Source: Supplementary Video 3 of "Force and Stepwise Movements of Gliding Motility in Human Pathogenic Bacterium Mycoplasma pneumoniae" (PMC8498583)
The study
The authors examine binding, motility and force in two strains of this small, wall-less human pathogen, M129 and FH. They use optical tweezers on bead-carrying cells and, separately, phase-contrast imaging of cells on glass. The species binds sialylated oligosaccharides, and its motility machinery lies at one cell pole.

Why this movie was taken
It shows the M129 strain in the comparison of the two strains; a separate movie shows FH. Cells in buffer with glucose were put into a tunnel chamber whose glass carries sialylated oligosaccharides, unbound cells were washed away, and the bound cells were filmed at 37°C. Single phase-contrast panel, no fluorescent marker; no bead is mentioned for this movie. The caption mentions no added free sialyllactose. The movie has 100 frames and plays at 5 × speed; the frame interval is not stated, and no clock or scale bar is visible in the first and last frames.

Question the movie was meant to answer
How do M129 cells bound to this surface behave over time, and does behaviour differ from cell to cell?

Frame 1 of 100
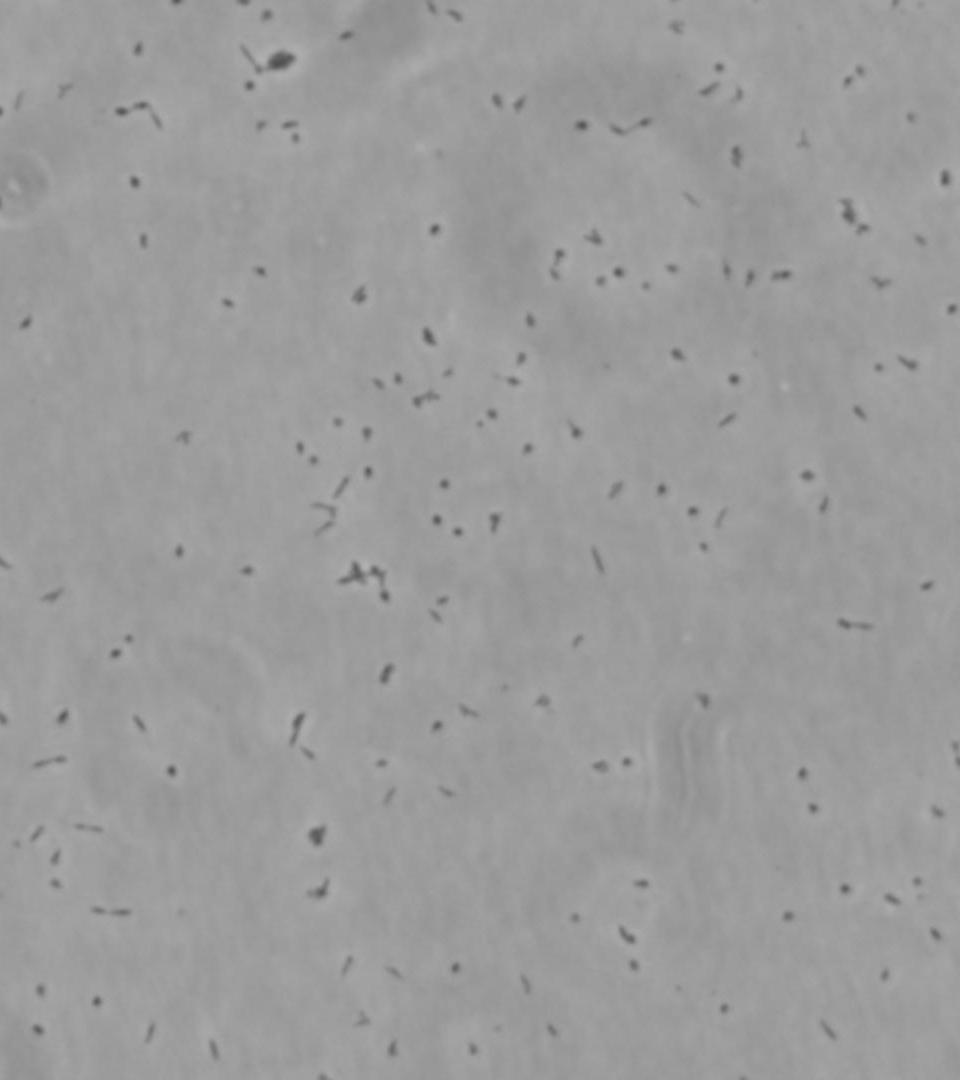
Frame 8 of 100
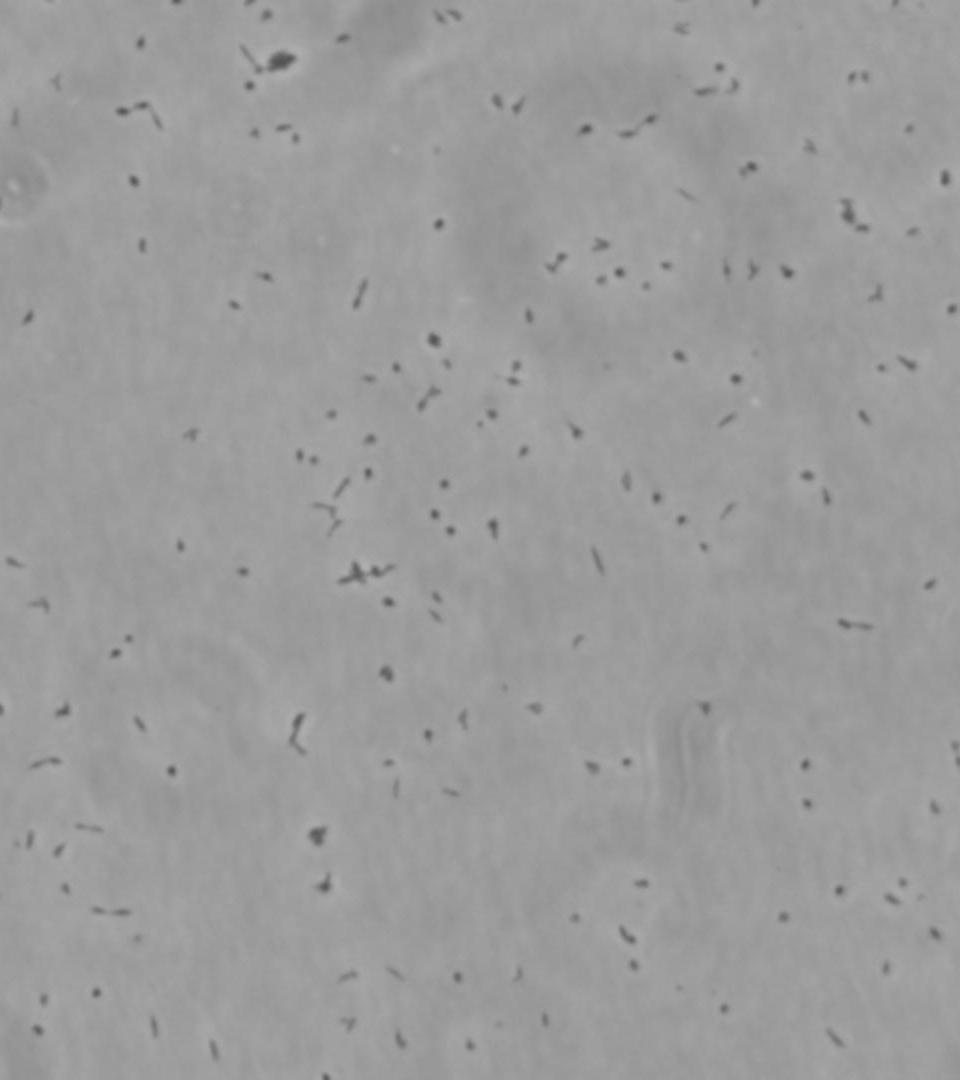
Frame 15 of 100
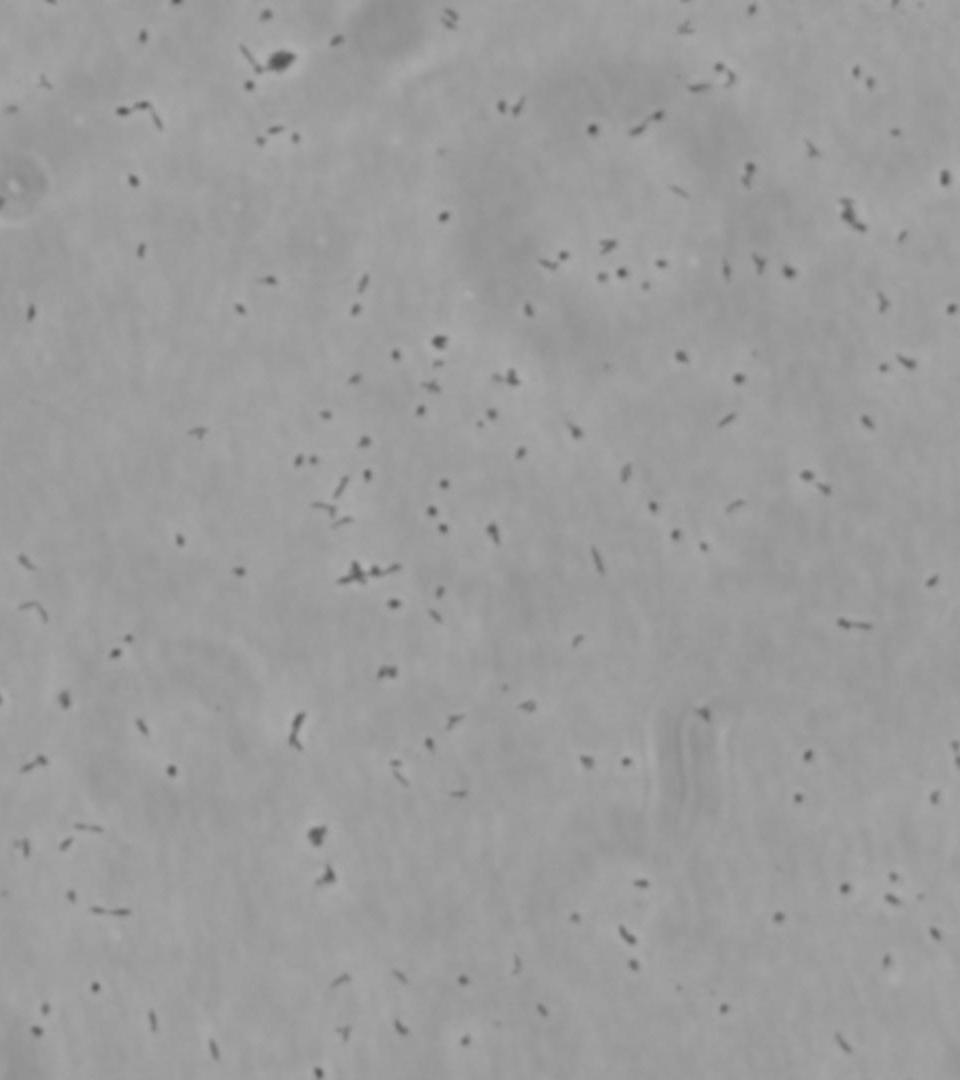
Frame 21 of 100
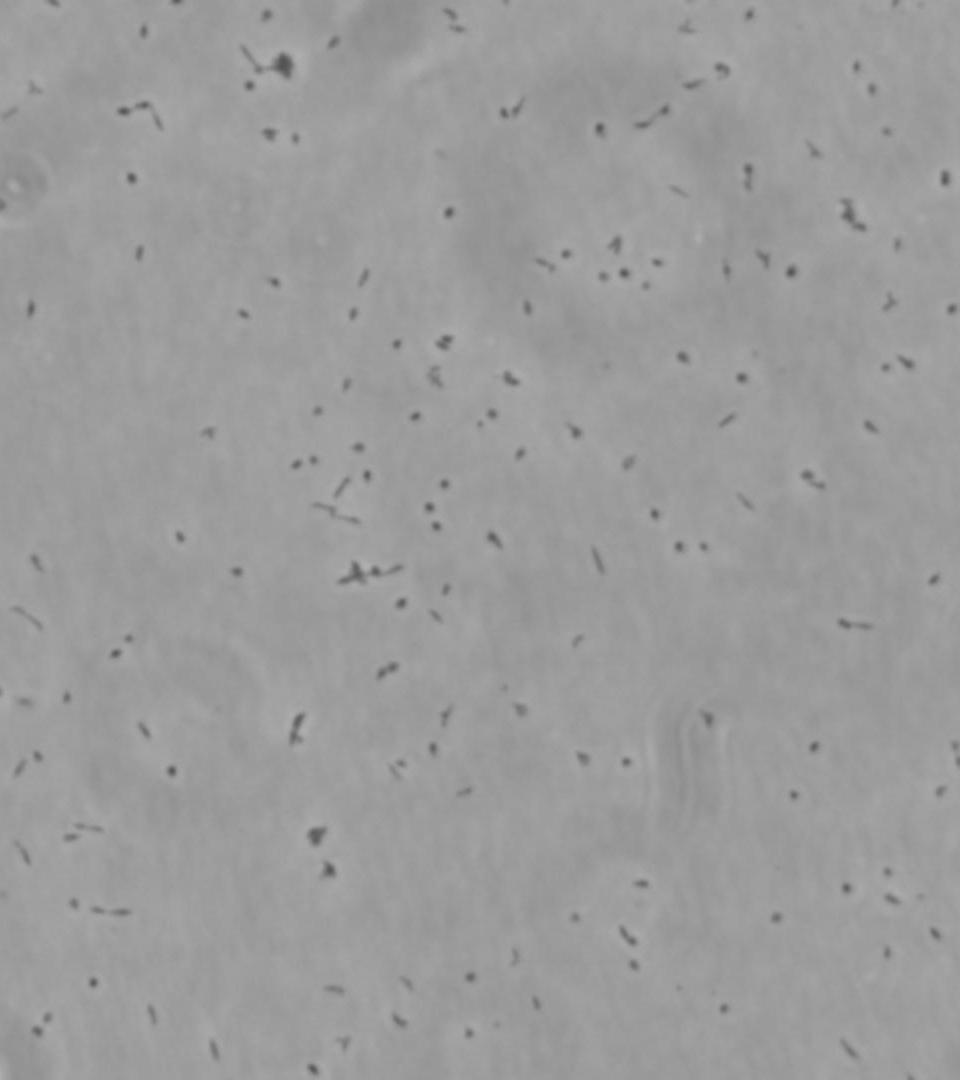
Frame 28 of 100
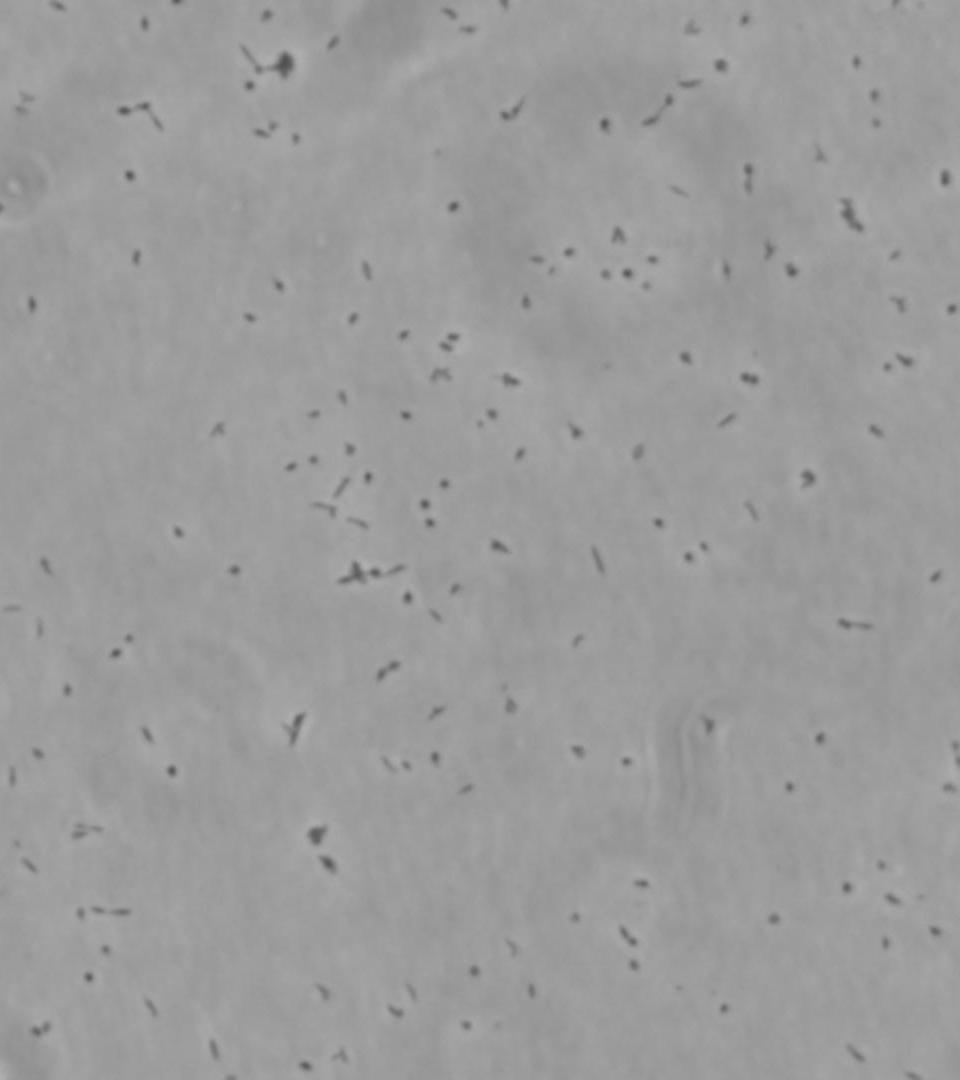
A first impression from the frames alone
The circling rod turns unevenly: slow stretches alternate with fast swings, and half-turns shorten late. The rod passes horizontal near frames 16, 45, 73 and 88, and vertical near 32, 52, 80 and 97. Half-turns therefore take roughly 28, 28 and then 15 frames. It also lingers on one slant from about frame 54 to 71, then swings quickly. Its second loop is shifted slightly from the first. A fixed bend in the cell gliding at constant speed would give a steady turn rate. Unsteady turning suggests changing speed, changing curvature, or a tail that intermittently sticks and releases. The notes report persistent circling but not this change of rate.

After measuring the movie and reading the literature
A gliding bacterium's rear end swings in bursts
One thin Mycoplasma pneumoniae cell glides round with a fairly steady front end while its rear end alternates between following the front's path and swinging outside it, so the cell turns in bursts; why the rear does this is untested.

The first reader noticed that one slim cell circling in the M129 movie does not turn evenly. That is confirmed, for one cell. It crosses horizontal at frames 15, 45, 72 and 88 and vertical at 33, 52, 80 and 96, almost exactly as listed. Its axis creeps at 2-3 degrees per frame, then swings at 9-14, several times over. The last half-turn is the shortest, but there is no steady acceleration; rather, no long slow spell follows frame 70.

This is not a camera effect. Drift is below a third of a pixel and no frame repeats; 67 other movers keep a steady median speed; simulated steadily turning rods vary by 2-10%, against 56% here.

The two ends behave differently. The leading end, presumed to carry the attachment organelle, moves at 1.74 ± 0.24 px per frame; the trailing end ranges from about 0.9 to 5. I compared the rear's position with the path the front had already taken. In slow phases it lies 1.9 px from that path, in fast phases 8.9 px outside it, with four outward excursions and three returns. Three simulated path-following rods stay at zero. This much is seen.

The cause is untested, and the evidence divides. One event looks like a release: the cell is visibly bent up to frame 15, straight at 16, and over frames 14-18 its axis turns 67 degrees while the front's direction turns 21. But in the other three bursts the front's own turning accounts for 81-88% of the rotation, and the front's path is about 1.5 times more curved in fast phases. The rear also keeps sliding forward when slow, so it is not glued to one point. Intermittent sideways hold of the rear and uneven steering by the front are about equally likely as the main cause, and may act together. Fixed geometry with changing speed is excluded: front speed changes only 1.26-fold.

How general is it? In the same movie 8 of 15 slender movers have the rear well outside the path for at least 30% of frames, but switching was examined only in this cell. The FH movie does not repeat it: of four measurable movers the one full circler keeps its rear inside its path.

The source paper shows trajectory stacks and average speeds (Figure 5) and infers surface drag, but does not describe turning or tails. The nearest result I opened is rupture of rear adhesions in circling malaria sporozoites; guidance by the mycoplasma organelle is also known. What remains new is a modest observation in one cell.

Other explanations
1. Uneven turning by the front machine, with a weakly attached rear carried round. For: the front's direction accounts for 81-88% of the axis turn in 3 of 4 bursts, front curvature rises about 1.5-fold and front turning leads the axis by 0-2 frames. Against: a rear passively following the path should stay on it (0 px in 3 of 3 simulations), yet it is 9 px outside in fast phases; the frame 15-16 jump. 0.4; it can act together with release.
2. Rear lifts off or tilts and diffuses. For: area falls to about 100 px at frames 63-70 and rises to 140 at 82. Against: all 4 excursions are outward. Not cleanly separable from release. 0.12.
3. Fixed bend at varying speed. Median front speed changes 1.26-fold while turn rate changes about 4-fold. Rejected.
4. Artefact. Drift, uneven frames and fitting error are excluded by checks. Front and rear were assigned by average direction of motion, not by a marker. Pooled orientation bias in other circlers is modest (0.84-1.47, few cells). 0.03.
5. Neighbour contact. Nearest cell 25-30 px away in frames 52-69, beyond one cell length (about 19 px). The approach of one trio cell coincides with that slow spell, but the spells at 1-11 and 20-27 occur at 29-48 and about 61 px. 0.03.

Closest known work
Nearest opened: PMC12884444, Plasmodium sporozoites gliding on circles must rupture rear adhesions, and falls in traction precede speed peaks. Same: circling glider, rear hold and release. Differs: actin-myosin motor, traction measured, and the event is a speed peak, not a swing of the body axis. What is left as new: in one M. pneumoniae cell, a nearly steady front with a rear that goes on and off its path, as an observation without traction data.
PMC8498583 (source, opened): drag inferred; nothing on turning.
PMC2759538 (opened): states that the terminal organelle is the motor and guides direction, citing Burgos 2008 (MG_217, organelle curvature); also in the references of PMC4923136 (opened). This supports rival 1. Burgos 2008 itself was not read.
PMC4263163 (opened): Pseudomonas slingshots, pili-driven.
PMC4833410, PMC11984735, PMC12583564, opened: nothing on this in the passages returned. PMC12056559: abstract only.

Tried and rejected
Rejected: uneven acquisition, drift, duplicate frames, neighbour contact, fixed geometry at varying speed.
Tests that went against the hold-and-release reading: axis turn exceeds front turn strongly in only 1 of 4 bursts; bend release versus turn rate rho 0.38; FH circler's rear is inside its path.
Tests not usable: a simple towed-rod model fits neither the target (r -0.17) nor the simulated steady rods (turn-rate CV 1.1 predicted against 0.05-0.10 observed), so it decides nothing. The automatic slip detector also flagged 1-4 frames in two simulated steady rods (that run stopped early and one patch was not clean), so its counts are not used. Fitted bend is noisy (SD 2-16 deg in simulated rods). Turn rate and rear speed are partly the same quantity and autocorrelated, so p values are not used.
Cannot be run here: imaging of rear contacts, local force, or sialyllactose on this cell.
Literature searches found no direct match.

